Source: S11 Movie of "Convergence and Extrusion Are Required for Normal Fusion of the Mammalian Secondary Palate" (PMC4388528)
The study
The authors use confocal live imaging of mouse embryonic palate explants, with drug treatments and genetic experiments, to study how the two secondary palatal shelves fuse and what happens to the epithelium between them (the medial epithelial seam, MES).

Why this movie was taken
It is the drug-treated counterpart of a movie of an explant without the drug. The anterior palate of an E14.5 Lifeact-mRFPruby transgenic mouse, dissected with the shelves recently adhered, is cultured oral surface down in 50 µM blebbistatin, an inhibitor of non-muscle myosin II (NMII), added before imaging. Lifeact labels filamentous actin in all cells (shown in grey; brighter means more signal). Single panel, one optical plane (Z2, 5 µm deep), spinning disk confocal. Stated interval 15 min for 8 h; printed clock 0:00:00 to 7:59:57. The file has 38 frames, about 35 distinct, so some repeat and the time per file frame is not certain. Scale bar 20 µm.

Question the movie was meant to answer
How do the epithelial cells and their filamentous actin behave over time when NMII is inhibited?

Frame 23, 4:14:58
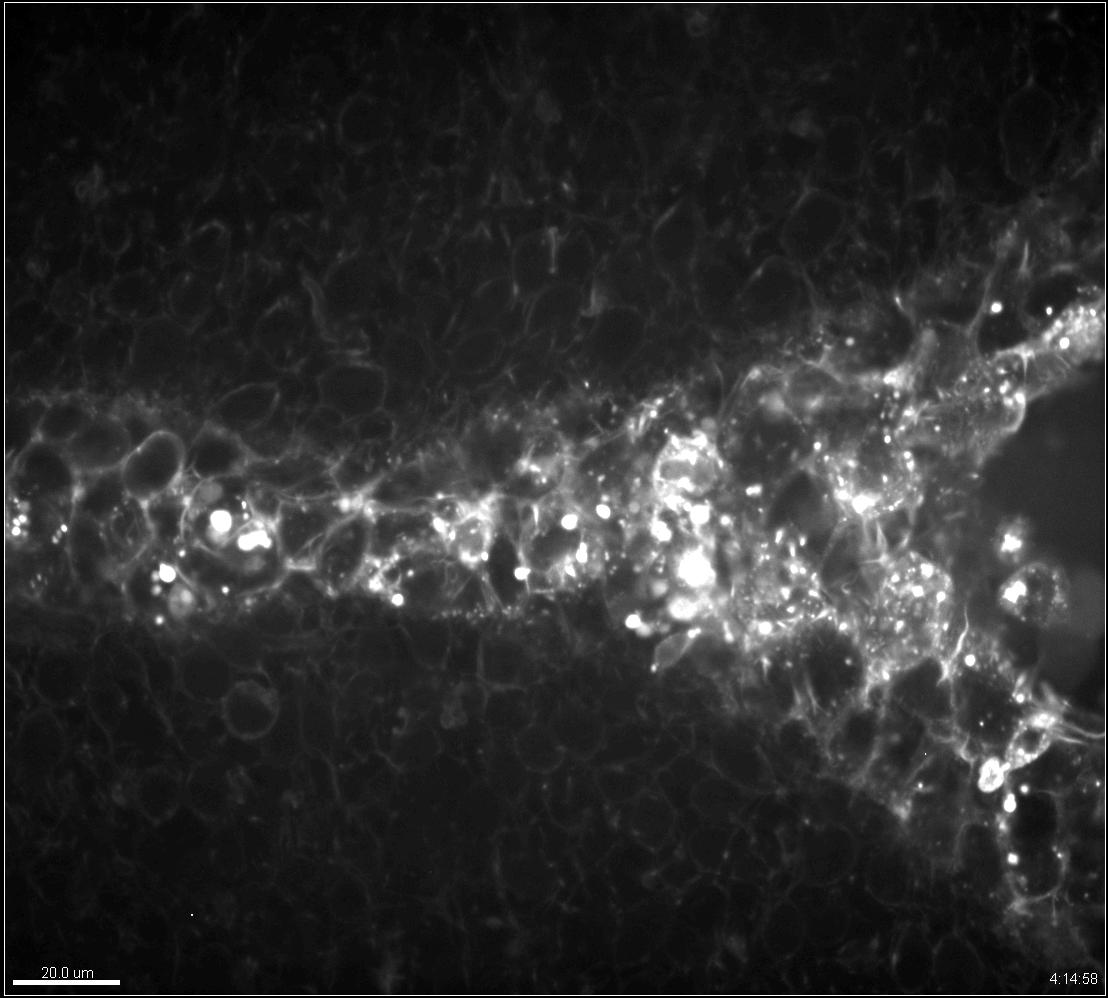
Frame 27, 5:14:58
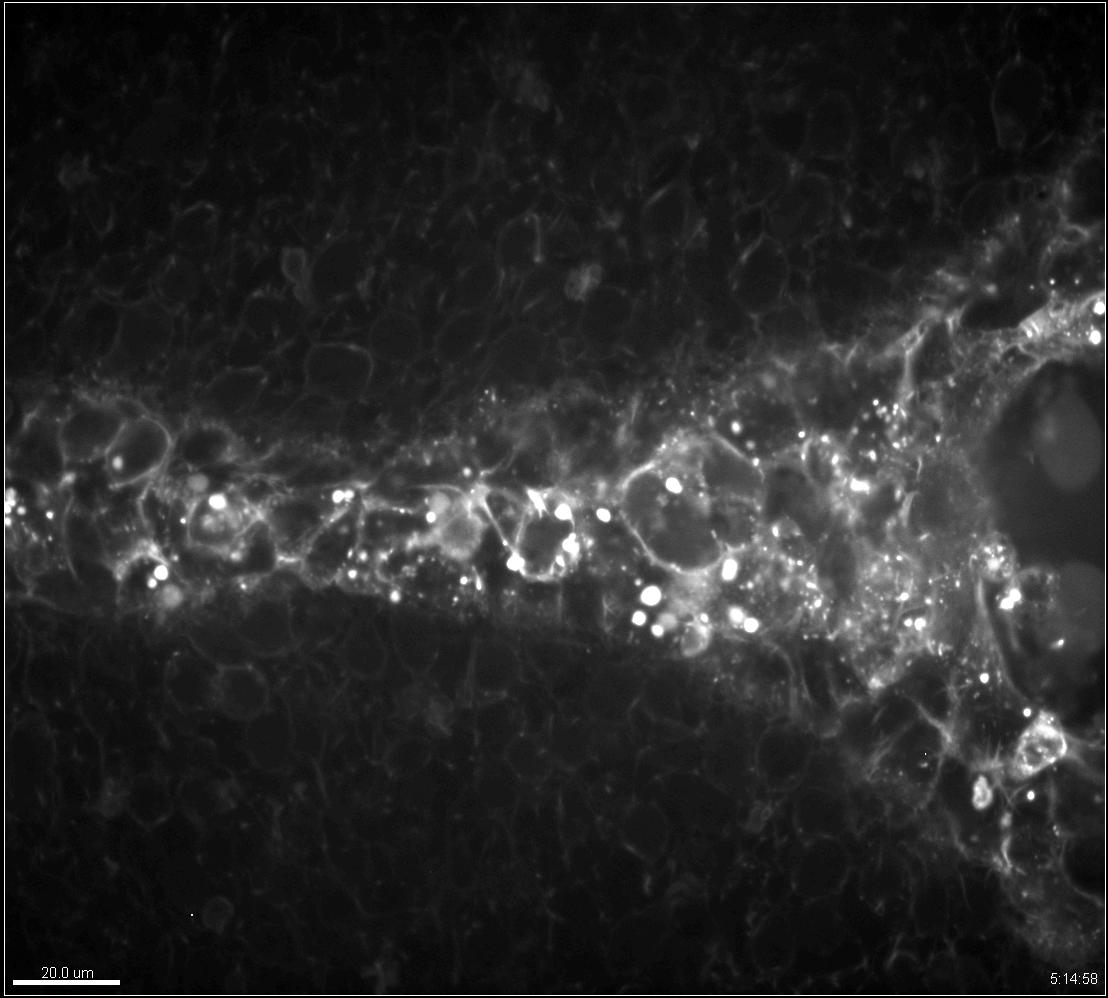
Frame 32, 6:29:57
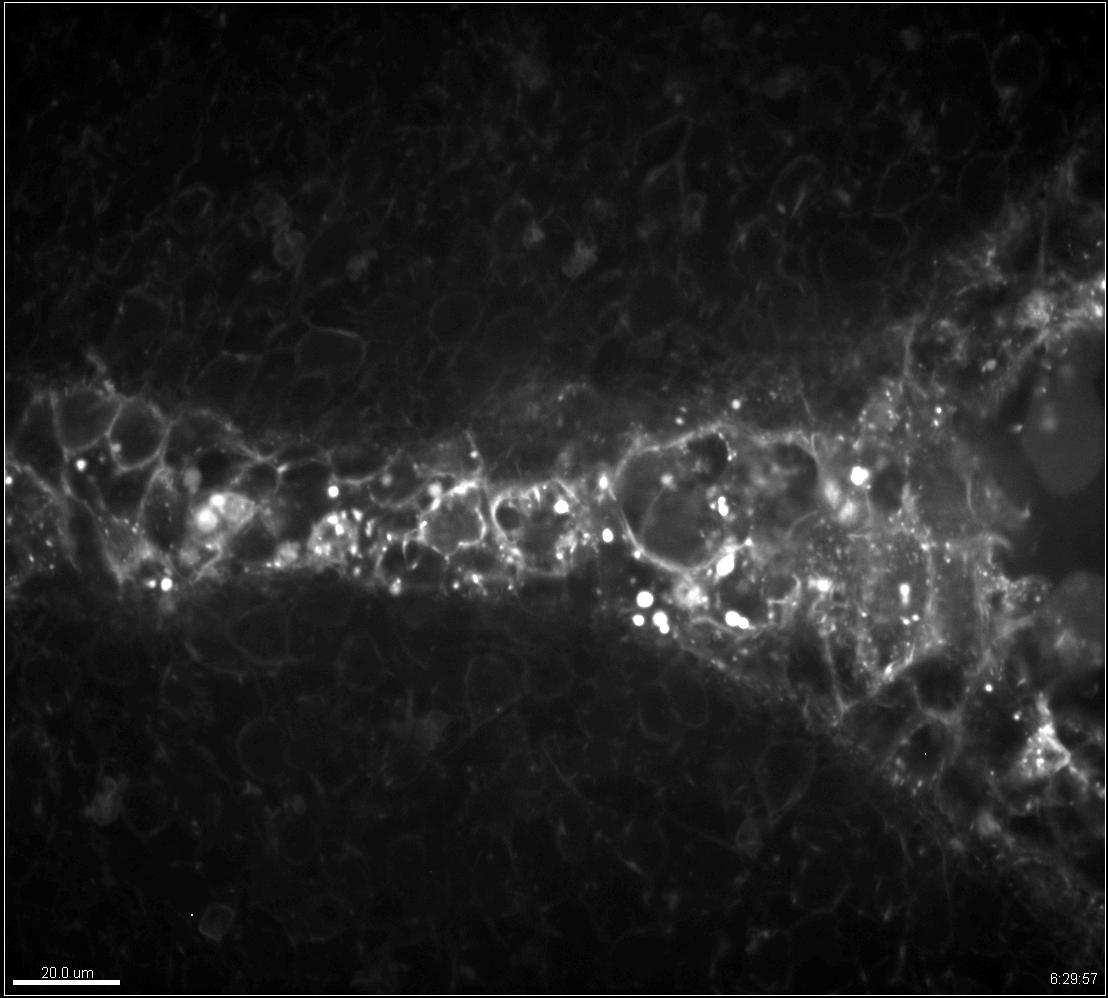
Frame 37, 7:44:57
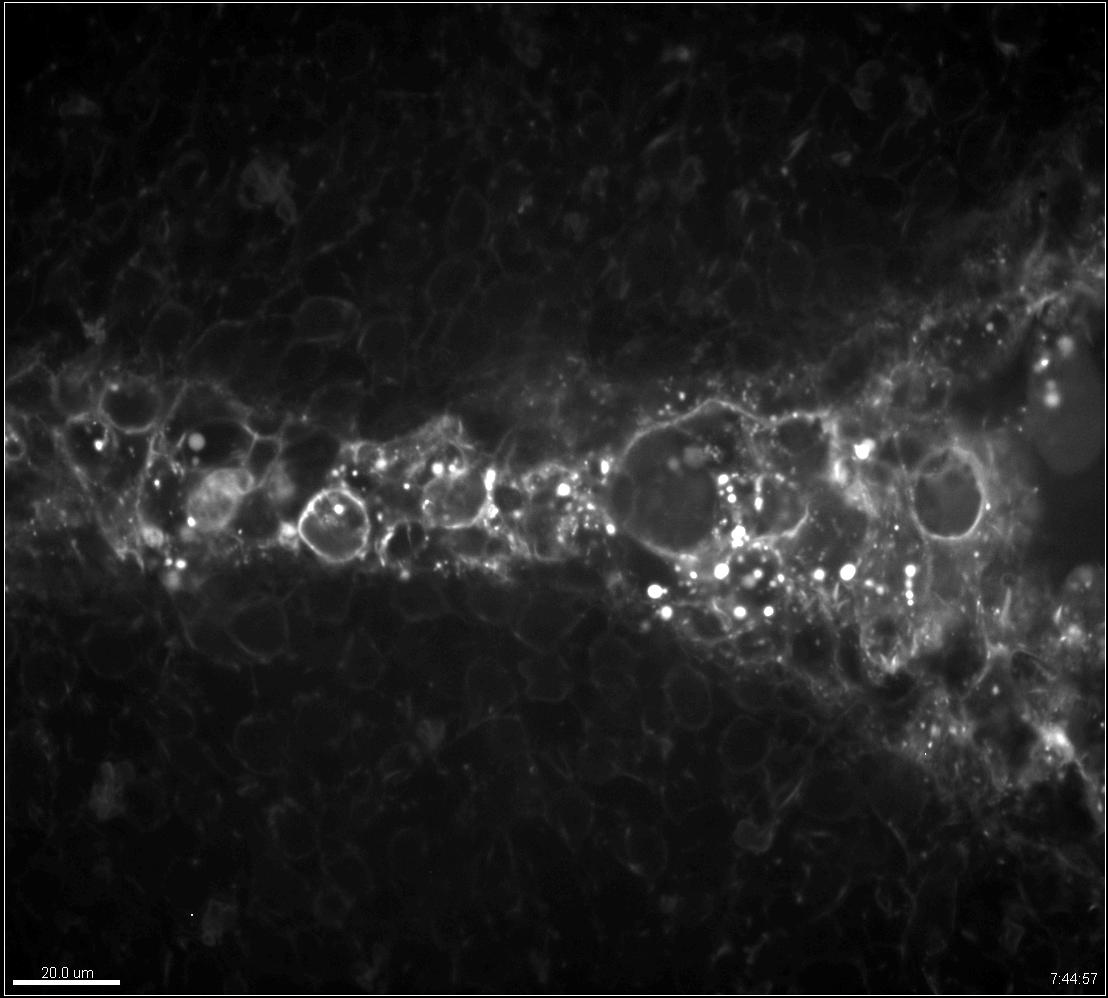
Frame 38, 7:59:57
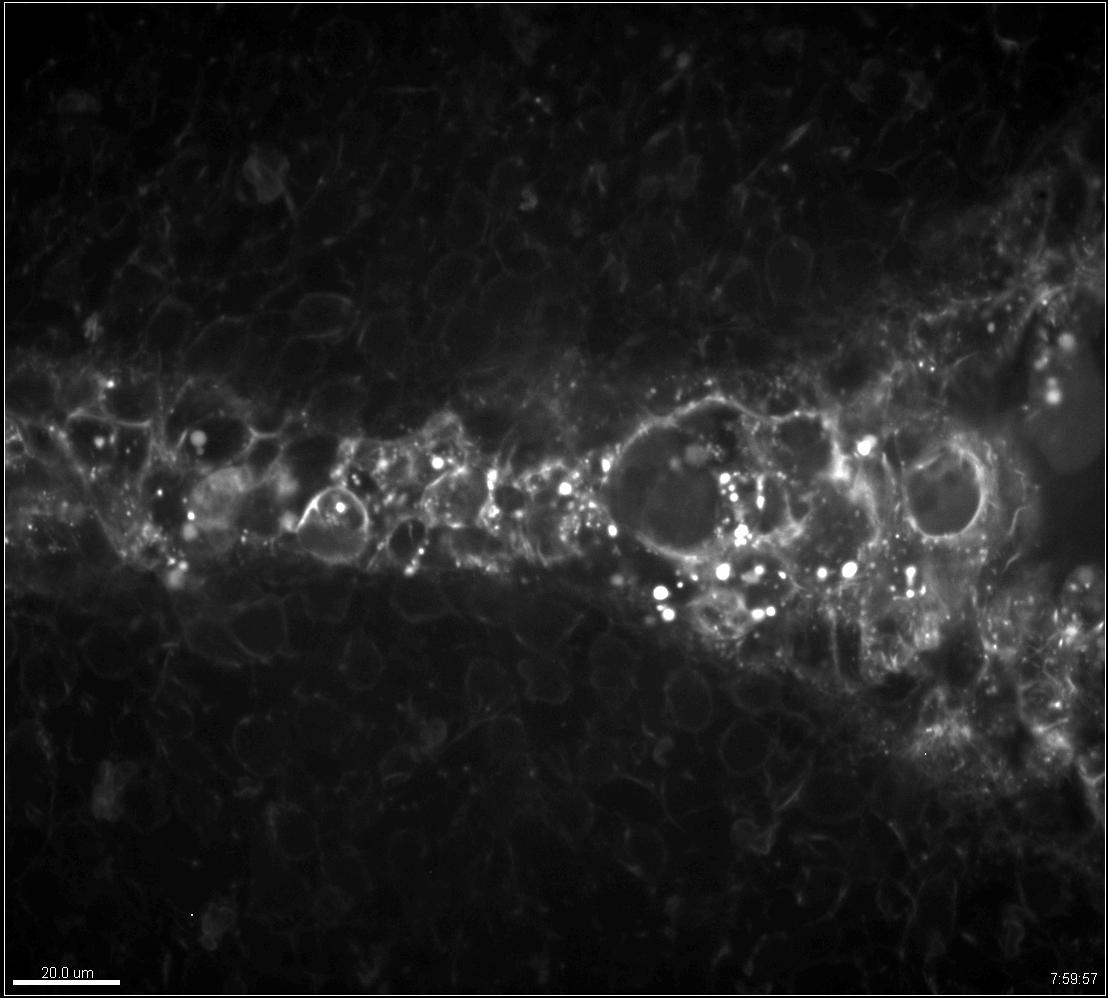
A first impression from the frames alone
The late actin shell forms where pale lobes had bulged, and curved actin fibres surround it. Seen: around 5:44:58-5:59:58 pale round lobes lie at the open margin. At 6:14:57-6:44:57 curved fibres and a hazy dome occupy about the same place. By 7:14:57-7:59:57 a round shell about 15 µm across has sharpened there, with arcs of fine fibres roughly concentric with it in the sheet. Inference: the sheet may have wrapped around a lobe or shed cell and built an actin-coated compartment without NMII activity. Established: phagocytic cups can be driven largely by actin polymerisation. The notes describe the lobes and the shell separately; this spatial and temporal sequence suggests they are one event. Arcs around a stationary round inclusion could also be passive bending of slack filaments.

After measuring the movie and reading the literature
Actin ring appears beneath one bulging body
In one mouse palate explant with non-muscle myosin II blocked, one round compartment gained an actin rim at about the time a body appeared directly above it in the next optical plane; two pale blobs seen earlier nearby were not what it enclosed.

This rests on one event in one treated explant, and three things cannot be tested: there is no membrane, nuclear or death marker, no external dye, and no 10 µm plane. What the ring encloses, whether it is closed and which cell makes the actin are therefore unknown.

The movie shows palatal epithelium with non-muscle myosin II blocked. The first reader saw pale lobes at the open margin, then a dome, then a round actin shell in the same place, and proposed that the sheet wrapped a lobe.

The shell is real. A rim appears at 7.0 h and is complete at 7.25 h around a lumen about 12-13 µm across; contrast rises from 0.27 at 6.75 h to about 1.0 by 7.5 h. No frames are repeated here. It is not unique: at least four other actin-rimmed compartments lie along the seam, and control positions reach similar contrast.

The proposed link to the lobes fails for both. They lie 11-14 µm from the shell centre at 5.75 h. In the authors' S8 Movie, the plane above in the same explant, two like lobes are still free about 10 µm to the side when the ring is complete.

S8 also shows a body above the ring. It appears at 7.0 h, centred within 1 µm of the ring, and brightens sharply at 7.25 h, a rise that 3 of 400 control sites reach. Whole-field drift does not explain it. I infer that a cell rounds up and bulges orally and that the ring is its boundary, at about even odds. But four other ringed compartments do not show this as a rule: three have no Z1 rise at the right time, and the fourth is ambiguous because tissue already fills that plane. Two smaller compartments that come and go at 6.0-6.25 h also show that this is not one fixed sphere moving into view. Engulfment of a different dying cell remains possible, and suits the debris in other compartments.

The curved fibres lie around the ring only close in, only from 7.0 h, and weakly in frame 37; those at 6.25-6.75 h are not concentric. This fits bending around an inclusion, which is untested.

The paper shows an early event from this movie (Fig 6E-H) and counts rare extrusions under blebbistatin, but does not mention this shell. In culture, blebbistatin shifts neighbours of a dying cell towards lamellipodia and lowers successful extrusion, so an actin rim without myosin II activity is not surprising in kind. No like structure was recognised in sampled views of probably one untreated explant.

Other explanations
(1) The sheet wraps the two pale lobes (reader's reading): 2 of 2 lobes remain outside the shell. About 3%. Wrapping of the separate pale disc at the site falls under rival 2.
(2) An actin cup around a dying cell or corpse (phagocytosis or cell-in-cell) without NMII activity. For: other compartments contain bright debris; vesicles or a chamber lie in the upper left of the ring at 7.5-8 h; no overlying bulge is needed, which suits the 4 other rings. Against: the body reaches the cavity-side plane; closure is not shown. About 27%.
(3) Actin rim around the nucleus of a raised flat cell. For: lumen about 12-13 µm with one or two darker spots, inside a wider hazy outline. Against: no nuclear label; no other nucleus clearly shows it. About 10%.
(4) Local rise or folding bringing an already complete shell into focus from the missing Z3 plane. Not excluded (a check tests only regions). About 10%.
(5) For the arcs only: passive bending of slack fibres around an inclusion fits their alignment only after the ring appears; not tested by any perturbation.

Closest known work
Nearest: PMC7810754 (opened, passages only). In epithelial culture, blebbistatin increases neighbour lamellipodia around a dying cell and speeds basal closure but lowers successful extrusions. Same: actin assembly around an outgoing cell with myosin II blocked. Different: laser-induced death, culture not palate; the passages read do not describe a lasting 13 µm ring. What is left as new is only this one late ring in palate.
PMC4388528 (source, opened): reduced, rosette-poor extrusion with blebbistatin; does not describe the ring or the body above.
PMC8585483 (opened, passages only): blebbistatin leaves macrophage uptake of 9 µm particles not significantly changed, with over 6-fold more cups beyond 90% engulfed but unclosed; bears on rival 2.
PMC9188751 (opened, one passage): BAX/BAK loss abolishes MES death and extrusion; does not address the ring.
PMC13522565, PMC8085119 (abstracts only): clearance of dying neighbours by epithelium or blastomeres.
Searches for entosis with blebbistatin returned nothing closer.

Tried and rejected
Against or limiting my reading: the ring-with-body link was not found as a rule in 4 other compartments (a first version, a check, was off-centre for these four and is used only for the shell and its 400 controls). Ring contrast is not unique. Arcs: frame 37 only 85th percentile, no alignment at 75-100 px, none in frames 31-33. Two transient walled compartments at 6.0-6.25 h. Z4 texture does not register with Z2, and Z3 is missing, so an earlier shell at depth is hardly tested. Whole-field focal drift rejected. Z1 segmentation merges with neighbours after 7.25 h, so only 7.00 and 7.25 h centroids are used. One orientation run gave no output and was rerun smaller; one registration run failed and was redone.

